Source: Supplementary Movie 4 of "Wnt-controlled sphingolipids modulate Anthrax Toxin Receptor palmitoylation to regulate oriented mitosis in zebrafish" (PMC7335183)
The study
The authors film dividing epiblast cells in living zebrafish gastrulae and test whether Wnt signalling, membrane sphingolipids and the Anthrax toxin receptor Antxr2a have a role in how divisions are oriented relative to the animal-vegetal axis of the embryo.

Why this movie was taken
It belongs to a set comparing wnt5a or wnt5b morpholino-injected embryos with and without added sphinganine, a sphingolipid precursor. From its place in the text this should be a wnt5b morphant given sphinganine (0.5 nl of 25 µM); the file itself has no label. Dorsal epiblast, shield stage (about 6 h post fertilization), confocal, single panel. Grey/white is H2A.F/Z:GFP, a histone marker showing nuclei and chromosomes. Animal pole is up, so the animal-vegetal axis is vertical. White double-headed arrows, added by the authors, mark division axes, which were measured at anaphase. The methods give z-stacks every 2 min for this type of movie; no clock or scale bar is visible in the frames viewed.

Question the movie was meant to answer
How are epiblast divisions oriented relative to the animal-vegetal axis in this condition?

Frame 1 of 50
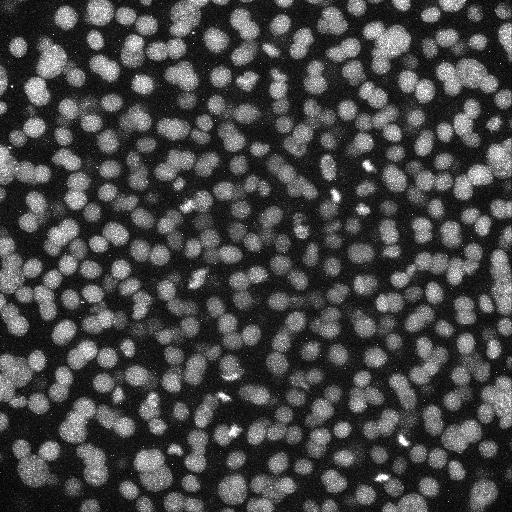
The dorsal epiblast at shield stage is a several-cell-deep sheet of future ectoderm that thins and spreads while its cells keep dividing. In zebrafish gastrulae generally, many of these divisions align with the animal-vegetal axis, so daughters separate along the direction in which the tissue is extending. Earlier work links this bias to Wnt/Frizzled planar polarity signalling, and to an Antxr2a-containing cortical cap that recruits actin and helps pull the spindle into line. Here Wnt5b should be depleted, and added sphinganine, which cells can convert into membrane sphingolipids, tests whether lipid supply affects that orientation.

H2A.F/Z:GFP shows only the chromatin, so spindle direction must be inferred from how chromosomes separate. The tissue is proliferating asynchronously: most of the several hundred nuclei are round and diffuse, in interphase, while roughly a dozen scattered cells hold compact, bright chromatin. Most of these are short, thick masses that look like sister sets already parted in late anaphase or telophase. At least three probable pairs can be matched, lying roughly 5-30° off the animal-vegetal axis, none of them marked. Only a few longer bars, one near the lower centre and one left of centre, look like metaphase plates seen edge-on, and plates can still rotate before anaphase. The much larger nuclei, mostly near the margins of the field, probably belong to the overlying enveloping layer; many touching nuclei may simply lie at different depths.

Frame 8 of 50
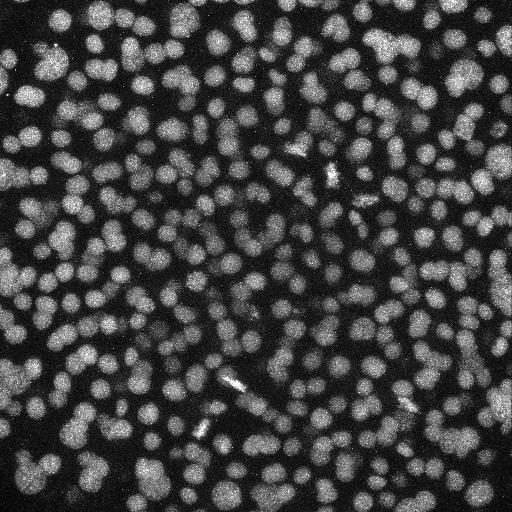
The first wave of mitoses is finishing while new cells enter, and the spindle in one of them is visibly swinging. Near the lower centre, a metaphase plate that began roughly across the animal-vegetal axis turns by about 55° over the last few frames without separating. Its spindle passes from about 20° on one side of the axis, through alignment, to about 30° on the other, so reaching the axis did not hold it. Cortical pulling on astral microtubules is probably turning it; whether this is a search for a weakened Wnt5b cue or normal pre-anaphase rotation cannot be told from one cell.

The short compact masses dim steadily and round into small nuclei without splitting, as daughters do when they decondense their chromosomes at the end of mitosis. Left of centre, the other early plate turns broad-face and stays that way, so its spindle has probably tipped toward the depth of the tissue.

Elsewhere, elongated nuclei have condensed into fresh plates. One upper-central plate lies nearly parallel to the animal-vegetal axis, which would send its daughters sideways if held. The others point in varied directions, and no axis is yet marked.

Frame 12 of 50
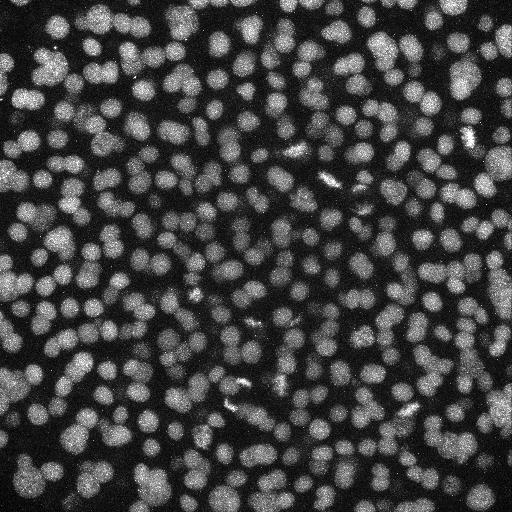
The first clear anaphase of this stretch divides near the animal-vegetal axis. At the lower centre, a tilted metaphase plate splits into two parallel chromatin bars, which spread to about 30° off that axis as spindle forces carry the sister chromatids apart. A fainter upper-central cell probably separates almost along the axis too, though it is harder to resolve. Left of centre, the cell whose plate had turned broad-face also gives two masses about 10° off, but one is much brighter and they sit only about half as far apart as other sisters, so this division is probably tilted into the depth of the tissue.

Other spindles are still turning. The upper-central plate that could have sent its daughters sideways did not hold: it swung roughly 50°, so its spindle now points closer to the axis. A lower-right plate passed through the animal-vegetal-aligned position and kept turning. Another, low in the field, broadened from a bar into a rounded face, suggesting that its spindle tipped toward depth.

Cortical pulling is therefore probably still rotating spindles, but rotation alone does not show a directional cue. Fresh plates keep forming, including one nearly parallel to the axis on the upper right, and so few divisions cannot establish a bias.

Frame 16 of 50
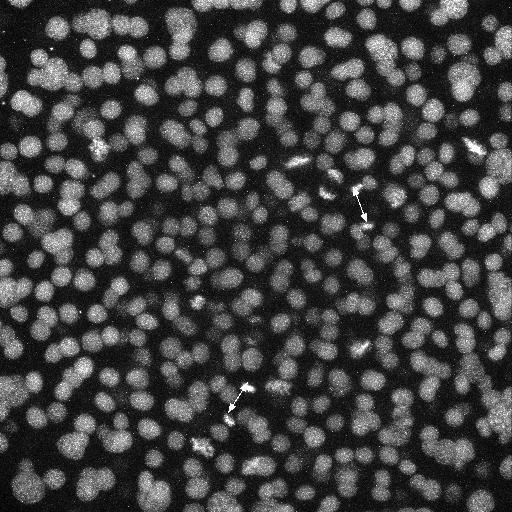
Several spindles have committed, and so far the divisions lean toward the animal-vegetal axis without matching it closely. The authors have now marked the two separations I described: the lower-central pair lies about 30-35° off the axis, and the fainter upper-central pair, now much clearer, about 20°, tilted the opposite way. Both keep their direction as the sister chromatids part, so rotation appears largely over by anaphase.

A tilted upper-central plate then opens into a ring and two curved chromatin masses, about 25° off the axis and not yet marked. A faint central plate, probably deeper, also seems to split nearly along it.

The upper-right plate, almost parallel to the axis earlier, has swung roughly 35-40°, moving its spindle closer to alignment before any split. Cortical pulling that still senses tissue polarity would explain this, but so might cell shape or tissue tension. These few divisions hint at a bias; they cannot show that sphinganine restored it. Other cells are condensing chromatin and forming new plates.

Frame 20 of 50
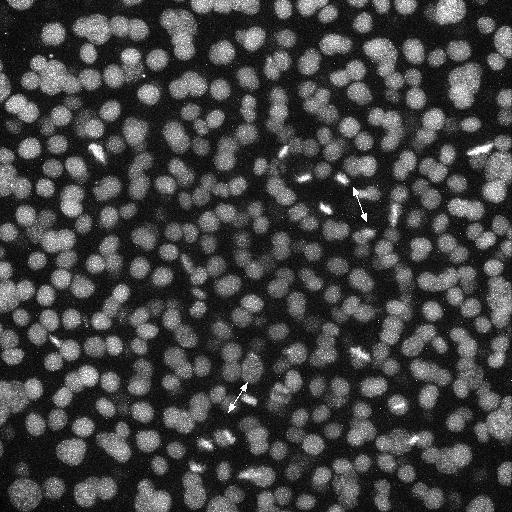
Four divisions now show how far spindle direction can vary among these cells. The unmarked upper-central pair keeps separating about 28° off the animal-vegetal axis, while its close neighbour splits about 35-40° off, tilted the other way. A third cell, below the marked lower-central pair, goes from plate to ring to two chromatin masses about 20° off. A fourth, the lower-right plate that had earlier swung through alignment, broadens and parts into sisters about 20-25° off. All three new anaphases turned their plates broad-face toward us just before splitting, so these spindles probably tipped or rolled in depth while settling into the tissue plane.

Other spindles have not settled. The upper-right one reached alignment but overshot by about 15°, and a different plate, just animalward of the new lower-right pair, swings through the axis by roughly 60°. Reaching alignment therefore does not lock a spindle; competing cortical pulls may be rocking it until anaphase. New plates at the upper left and right of centre stand steeply, aiming their spindles mostly across the axis for now. The marked lower pair keeps its direction as both daughters shift vegetally. The lean toward the axis persists, but loosely.

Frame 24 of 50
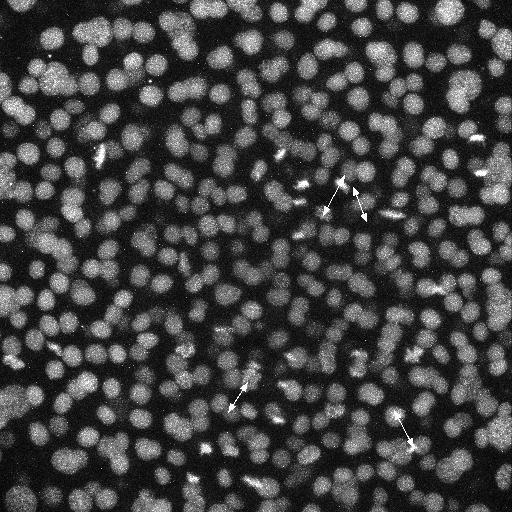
Spindles are still being driven through large rotations before anaphase, and three more cells now divide close to the animal-vegetal axis. The upper-right plate that had overshot alignment opens into a ring and splits into two bars about 8° off, so it corrected most of its error before committing. Below the upper-central divisions, a faint plate already lying almost across the axis broadens and separates within about 5° of the axis. Near the lower centre, another plate broadens and splits about 10-15° off, not yet marked.

The steep plate right of centre swings roughly 90°, taking its spindle from across the axis to near alignment, without splitting yet. The upper-left plate turns too, but remains steep, with its spindle still transverse. Turning is therefore not uniformly toward the axis.

The authors mark the upper-central pair and the lower-right pair, each a little over 25° off with opposite tilts. The animal-vegetal lean is strengthening, consistent with a working orientation cue, though without a control cell shape or tissue tension could produce it. More cells are condensing chromatin.

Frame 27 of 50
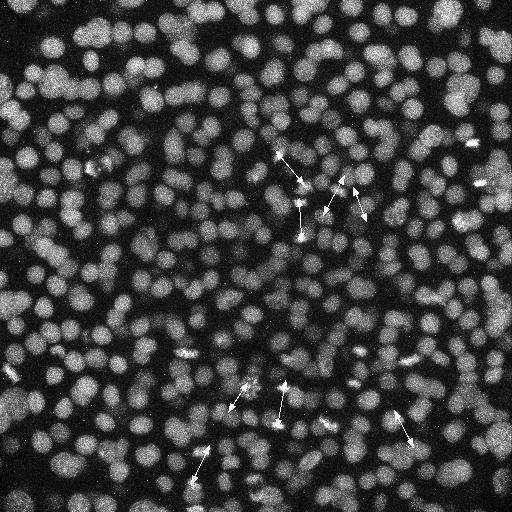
The tissue is adding divisions that fall mostly near the animal-vegetal axis, but one cell now enters anaphase mostly across it. The authors mark four more divisions, all of which began earlier, at about 37°, 24°, 2° and 10° off the axis. To the right of the lower-central pair, another cell's chromatin resolves into two parallel bars separating within about 10°, not marked. The upper-right sisters move farther apart and keep their direction.

The upper-left plate, steep until then, briefly turns broad-face and breaks into two clumps lying almost side by side, about 70° off the axis. Its spindle probably tipped in depth on the way into anaphase but had not turned toward the axis when the sisters began to part. The right-of-centre plate held near alignment, then broadened into a rounded face, probably because its spindle tipped in depth.

Newly condensed chromosomes have gathered into plates, several pointing their spindles within about 25° of the axis, while the plate at the left margin turned away, to about 45-50°. A directional bias therefore seems present but leaky; without untreated morphants, it cannot be credited to sphinganine.

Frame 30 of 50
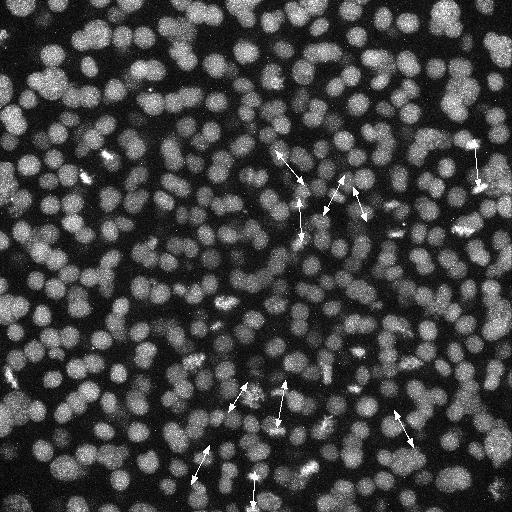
The tissue is adding near-axial divisions, but spindles still wander, and one kept turning after its sisters parted. The plate right of centre that had swung about 90° and tipped opens into a ring, then splits about 8° off the animal-vegetal axis, so that rotation ended near alignment. The upper-right pair is now marked at about 5-7°, as is a pair low in the field, almost on the axis.

The upper-left sisters, which began parting about 70° off axis, swing to 40-45° as they separate. Cortical pulling on an elongating anaphase spindle, or jostling by neighbours, could do this, so anaphase does not always fix the direction.

Other spindles move away from alignment. The left-margin one drifts to roughly 60°, and the lower-left plate, formerly near-aligned, tilts and broadens, probably tipping in depth. The axial bias strengthens, with oblique exceptions, but its cause remains untested here.

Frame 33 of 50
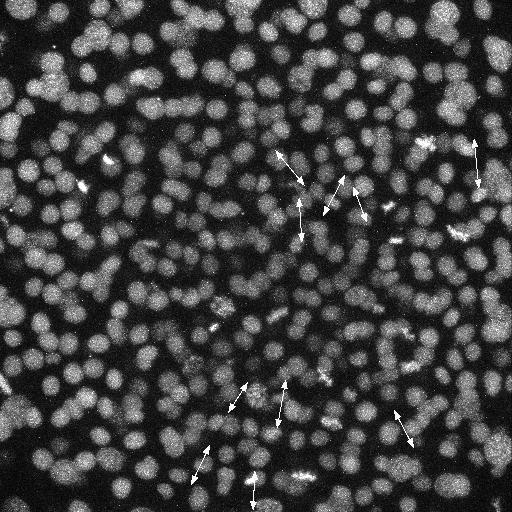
No new division is marked in this interval; the cells are mainly repositioning spindles, and more turn toward the animal-vegetal axis than away. Low in the field, one metaphase plate swings about 30° to lie almost across the axis, bringing its spindle into near alignment. Its neighbour turns faster, from a strongly oblique spindle to within about 15°, and a faint, probably deeper plate left of centre swings roughly 40° late in the interval to the same effect. Cortical pulling is the likely driver, though cell shape could guide it.

The correction is not uniform: the left-margin spindle swings toward alignment, then back to about 60°, and a plate left of centre opens into a rounded face, probably tipping in depth.

Committed cells are steadier. The right-of-centre sisters part further at about 10°. The upper-left pair now holds near 43°, so its anaphase rotation stopped without reaching alignment. The upper-right sisters dim and round as their chromatin decondenses, while a nearby nucleus condenses to enter mitosis.

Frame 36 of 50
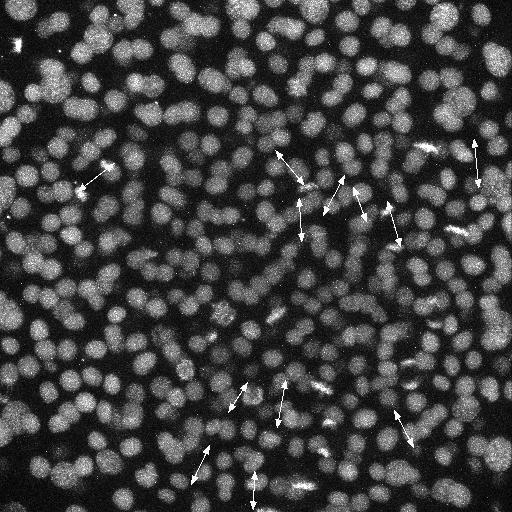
Two more cells commit close to the animal-vegetal axis, while the marked axes now include a clear oblique outlier. Low in the field, a plate opens into a ring and splits into two chromatin bars about 12° off the axis; to its right, another plate broadens, then probably resolves into sisters parting within about 5°. Both turn broad-face before splitting, suggesting that their spindles tip or roll in depth. The right-of-centre sisters are marked at about 15°, slightly more oblique than when they first parted, and the upper-left pair at about 50°, so its anaphase swing never brought it into line.

Metaphase spindles still move both ways. Two right-hand plates tidy into bars with spindles within about 20° of the axis, whereas a central one tilts away to about 40°. At the upper-left edge of the field a very bright chromatin mass appears, shorter and thicker than a metaphase plate; it is more likely one set of newly separated sister chromatids, its partner out of view, than a spindle still choosing its direction. Cortical pulling thus probably biases orientation without fixing it, and sphinganine's contribution remains untested here.

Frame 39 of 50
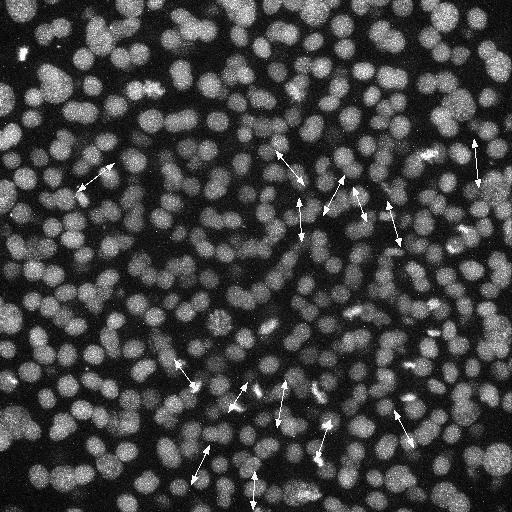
Anaphase is now adding oblique divisions as well as near-axial ones, and one pair turns strongly while its sisters part. Left of the lower-central divisions, a rounded plate opens into a ring and splits about 35° off the animal-vegetal axis, now marked. The low pair that began parting about 12° off is marked at about 18°. Next to an older lower-central arrow, a broad-face plate splits nearly across the axis; its sisters then swing to about 50-55° off, so this spindle too is probably still being pulled or jostled after chromatid separation. On the right, a tilted plate opens and begins splitting about 30° off, while a faint pair below it parts almost along the axis.

Metaphase spindles remain unsettled: the upper-right one rocks through alignment, the central one swings transverse and partly back, and a lower-central one turns away. At the upper left, newly condensed chromosomes gather into a plate lying almost across the axis, so that spindle starts within about 5° of alignment. The bias therefore looks looser than the earlier near-axial run suggested. Other nuclei are condensing, so mitotic entry continues.

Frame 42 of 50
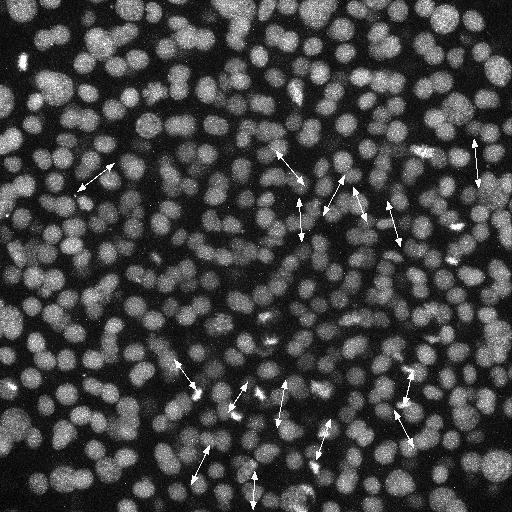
Anaphase now favours the animal-vegetal axis again, and one spindle corrects its direction after the sisters part. The right-hand pair that began separating about 30° off swings to within about 10° as its chromatin bars move apart; cortical pulling on the elongating spindle, or crowding by neighbours, could do this. The central spindle, which had swung transverse and partly back, opens its plate into a ring and splits about 13° off. The authors mark a lower-right pair at about 13°. The oblique lower-central sisters stay near 45-50°, so late correction is not universal.

Other spindles still move: the upper-right one rocks back close to alignment. The upper-left plate, whose spindle had lain within about 10° of the axis, abruptly turns broad-face, so it probably tips in depth and gives up that alignment. Newly gathered upper-central chromosomes form a steep plate, aiming their spindle across the axis. The older upper-left daughters are decondensing into round nuclei. An axial bias with exceptions persists, but without untreated morphants sphinganine's role stays open.

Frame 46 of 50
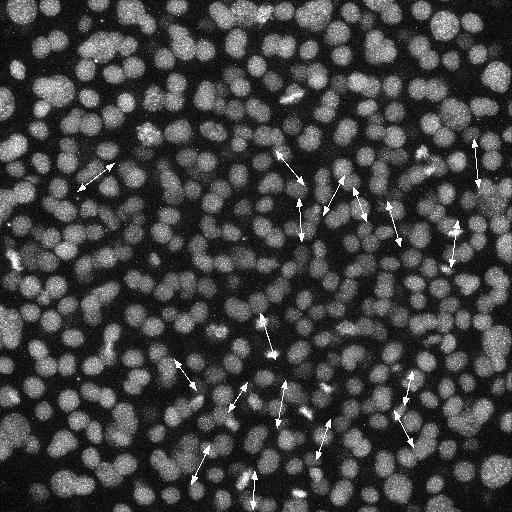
Anaphase again sorts into near-axial and oblique outcomes. The right-hand pair whose direction shifted late is marked at about 8° off the animal-vegetal axis, and the central pair at about 18°, so both stayed near alignment as their sisters parted. A lower-central plate opens into a ring and splits about 35-40° off, holding that tilt as its chromatin bars separate. The upper-right plate, which had rocked through alignment, tilts away, broadens and begins splitting about 25° off; its spindle was apparently caught on an oblique swing.

The steep upper-central plate stays a bar and turns through roughly 90°. Its spindle goes from mostly transverse, through alignment, to about 25° off on the other side, the same overshoot seen in other metaphase cells here. The upper-left plate that had turned broad-face stays that way, its spindle direction hidden. Fresh plates at the left margin and low in the field still aim their spindles mostly across the axis.

The bright mass at the upper-left edge dims and rounds without splitting, as a daughter finishing mitosis would. The bias remains, but loosely; sphinganine's contribution is still untested.

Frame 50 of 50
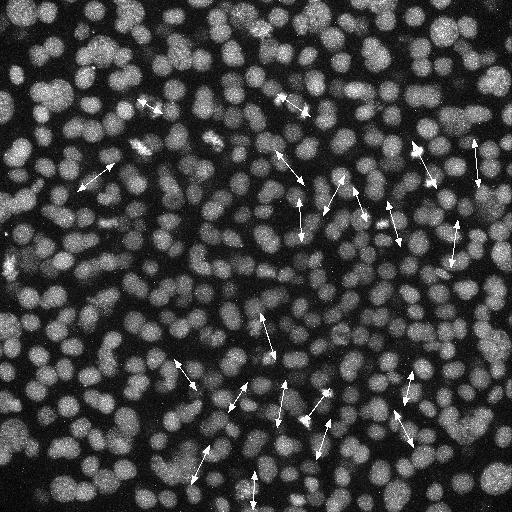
The last divisions in the movie are the least aligned yet: two cells on the animal side commit mostly across the animal-vegetal axis. The upper-central plate, whose spindle had passed through alignment to about 25° off, keeps going the same way and its sisters part at nearly 60°. The upper-left cell, whose spindle had once lain almost along the axis before the plate turned broad-face, reappears as a steep plate, opens into a ring and splits at about 60°. Both cells therefore passed through or held alignment and lost it, so here the fault is in holding or regaining direction rather than in reaching it. The upper-right and lower-central pairs hold at about 27° and 38°.

Overall, roughly 14 of the 21 marked axes lie within 30°, about twice the number expected from random in-plane orientation, and only three exceed 45°, all toward the animal side. Local cues may differ there, but three cells cannot show it. The epiblast therefore keeps a polarized but imprecise division bias, consistent with working spindle orientation. Whether sphinganine supplied it needs the untreated morphants. New plates are still forming as the movie ends.

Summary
The dorsal epiblast divides asynchronously while spindle positioning adds a directional bias to its growth. In each cell, cortical pulling on astral microtubules probably turns the spindle; only chromatin is labelled, so that motor is inferred. Times assume one frame per 2 min stack; the frames carry no clock. The earliest compact chromatin was mostly sister sets finishing mitosis. By about 14 min (frame 8) a plate had visibly swung through alignment, and by 20-30 min (frames 11-16) the first clear anaphases separated about 20-35° off the animal-vegetal axis. From 40 to 70 min (frames 21-36) most new divisions fell near the axis, although metaphase spindles turned by up to about 90°, overshot alignment or tipped in depth. Around 52-58 min and 74-82 min, sister chromatids in a few cells changed direction after parting. Later outcomes were mixed, and the last two marked divisions on the animal side, by 98 min (frame 50), lay almost 60° off the axis after both spindles had earlier been at or near alignment. Mitotic entry continued throughout.

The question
Divisions were biased toward the animal-vegetal axis, but loosely. In frame 50, 14 of 21 marked axes lie within about 30°, four at 30-45° and three at about 53-60°; random in-plane orientation would put about seven within 30°, and 14 or more would arise by chance about twice in a thousand. A few clear pairs were never marked: one lower-central pair about 50° off (frames 38-42), and two on the right within about 10° (from frames 24 and 36); including them does not change this. Frames 16, 30 and 39 show the marked axes accumulating. The movie clearly shows a bias in this embryo, but answers only partly: it is one field, angles are projected, and the morphant-sphinganine identity is inferred. A companion file, Supplementary Movie 3, also unlabelled but possibly the untreated counterpart, has only 5 of 18 marked axes within 30° and seven beyond 60°, close to random if its animal pole is also up. That fits a rescue by sphinganine, but its identity must be confirmed, and nothing here shows Antxr2a or lipids.

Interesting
First, some spindles turn after chromatid separation. The upper-left pair moved from about 70° to 40-45° before being marked at about 50° (frames 27-36), and a right-hand pair from 30° to about 8° (39-43). Cortical pulling may persist into anaphase, or neighbours may push the daughters. I am fairly sure of the turning, not its cause; imaging membranes and microtubules with laser cutting of asters would test it.

Second, several plates turn broad-face, opening as rings, before splitting in the tissue plane. Spindles may tip through depth and then be levelled by planar cues or cell flattening. One upper-left cell lost near-perfect alignment this way (frames 37-50), and one left-of-centre division probably stayed tilted in depth (frame 10). Confidence is moderate, because depth is lost here; three-dimensional spindle-pole tracking would test it.

Third, spindles often pass through alignment without stopping. The authors' supplement says wild-type spindles turn in directed episodes until aligned, whereas wnt5b-morphant spindles fluctuate randomly; the rocking seen here may mean that holding the axis is only partly restored. The three most oblique marked axes also lie toward the animal side, but three cells are weak evidence. Mapping angle over time against position, cell shape and tension across many embryos would test both.

